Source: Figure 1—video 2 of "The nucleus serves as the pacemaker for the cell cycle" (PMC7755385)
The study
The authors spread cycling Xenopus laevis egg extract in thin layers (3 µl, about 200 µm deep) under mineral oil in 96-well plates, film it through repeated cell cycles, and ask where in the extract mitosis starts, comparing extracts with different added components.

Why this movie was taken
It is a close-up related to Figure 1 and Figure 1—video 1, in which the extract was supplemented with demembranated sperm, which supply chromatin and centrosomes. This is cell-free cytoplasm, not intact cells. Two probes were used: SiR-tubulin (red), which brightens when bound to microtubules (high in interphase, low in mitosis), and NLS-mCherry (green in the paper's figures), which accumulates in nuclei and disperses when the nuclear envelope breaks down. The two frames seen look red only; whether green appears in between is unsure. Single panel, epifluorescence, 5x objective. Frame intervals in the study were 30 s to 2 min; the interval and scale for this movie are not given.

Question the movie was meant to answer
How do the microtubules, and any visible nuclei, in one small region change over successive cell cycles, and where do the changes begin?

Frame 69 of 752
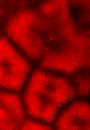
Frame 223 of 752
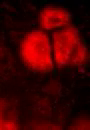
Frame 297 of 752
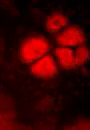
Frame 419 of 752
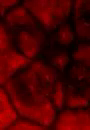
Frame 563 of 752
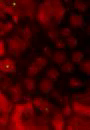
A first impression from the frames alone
An aster without a nuclear point sits inside the nucleated cluster yet stays single and clears late. A side lobe appears on the right-hand sister by 223 and is a separate third aster beside that pair by 297. At 365 it is one weak focus while its neighbours are paired. At 386, 408 and 472 it holds no clear nuclear point, and at 515 it is again single and weaker. At 558 it keeps more polymer than the nucleated territories around it, which have largely cleared. The notes weaken the link between nuclei and early mitosis because late territories lie far out. This aster is an internal control surrounded by early nuclei, so the comparison points to a very local nuclear or centrosomal effect, or to slow local exchange of active Cdk1. That its identity is the same in every cycle is inferred from its nearly constant place.

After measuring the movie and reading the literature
A nucleus-free compartment follows its dividing neighbours
In one movie, a small compartment without a visible nucleus entered mitosis 2 to 3 minutes after its nucleated neighbours in four of four cycles measured, a delay that distance from the nearest nucleus accounts for within about one minute.

What is seen: one small microtubule compartment beside the right-hand nuclear pair returns to within about 3 pixels of the same place in five of five regrowths. It comes up as one focus in the four that can be followed clearly, while adjacent sperm-derived foci are paired. It shows no nuclear signal in four of four cycles. In four of four it enters mitosis 2.2-2.8 min after the median of the compared nuclei, and after all 19 of those nuclei. The first reader's account is right on these points. 'Surrounded by early nuclei' is not: nuclei lie on one side only in the first cycle, and most or all of the way round only in the last two.

The meaning proposed was a very local nuclear effect or slow exchange of active Cdk1. Either needs the compartment to be later than nucleated cytoplasm equally far from a nucleus. The proper test uses all nuclei in the well, since the cropped movie hides the nearest one in the third cycle. So measured, the residual delays are +0.91, -0.56, -0.11 and 0.00 min; four of four fall within the spread of equal patches of nucleated territory. One count speaks against a pure distance account: in the first cycle it was later than 98% of other pixels at that distance, by 0.92 min, less than one 1.25-min acquisition. A border delay of under a minute therefore remains untested.

In the two sperm wells measured, nucleus-free compartments were later than their nucleated neighbours in 101 of 131 cases: 58 of 62 in the same well and 43 of 69 in the independent one. Against nucleated pixels at equal distance only 55 of 131 were later. Segmentation was automatic, cases repeat across cycles and scatter is wide, so this argues only against a large general delay.

The local wave speed, 62-72 µm/min, agrees with the paper's 54 ± 13 and 65 µm/min. The paper states that only sperm-associated compartments with their centrosomes divide, supports this with boiled centrosomes and phage-DNA nuclei, and maps graded entry around nuclei in this very well. Related waves (Nolet 2020) and centrosome-free asters in nuclei-free regions are also known.

What is untested: whether this compartment lacks a centrosome, whether it is physically continuous through mitosis, and Cdk1 activity itself. The finding is a real, well-behaved example of what the paper reports, with no sign of a new mechanism at this time resolution.

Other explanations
1. Border slows exchange of active Cdk1. Predicts extra delay every cycle; seen at most in 1 of 4 and not as a group shift (55 of 131 later). Delays under about 1 min are untested. About 0.08.
2. Nuclear effect confined to nucleated territories. Predicts a step at the border; 4 of 4 residuals are within the range of nucleated patches. About 0.02.
3. Hidden nucleus or non-duplicating centrosome. No green in 4 of 4 cycles; a centrosome cannot be tested without a marker. About 0.05, and it would not change the timing result.
4. Different asters in one place. Focus returns within about 3 px in 5 of 5 regrowths; physical continuity through mitosis is untested.
5. Repeated frames. They set the 1.25 min limit but cannot create a lag of 2 acquisitions in 4 of 4 cycles.

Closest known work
PMC7755385 (source, opened: most of Introduction, Results, Discussion, imaging methods): nearest. Same well, non-division without sperm, outward waves. Left over: following one nucleus-free compartment beside the cluster and testing its border for delay.
PMC7314552 (Nolet 2020, passages opened): nuclei are pacemakers and waves travel from them through the tube; no compartments compared.
PMC12516129 (2025, passages opened): centrosome-free asters and compartments form in nuclei-free regions of extract containing sperm nuclei; mitotic entry against nucleated neighbours was not seen in the passages read.

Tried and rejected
Crop-only distances were replaced by whole-well distances, which removed an apparently early entry in E. The first group test matched against all pixels, including other nucleus-free ones; it was replaced by matching only against nucleated territories, which gives a wider scatter. An absolute regrowth threshold failed for bright neighbours and was replaced by half-rise. 'Persistent extra polymer' was rejected. Searches in checks found no closer paper.

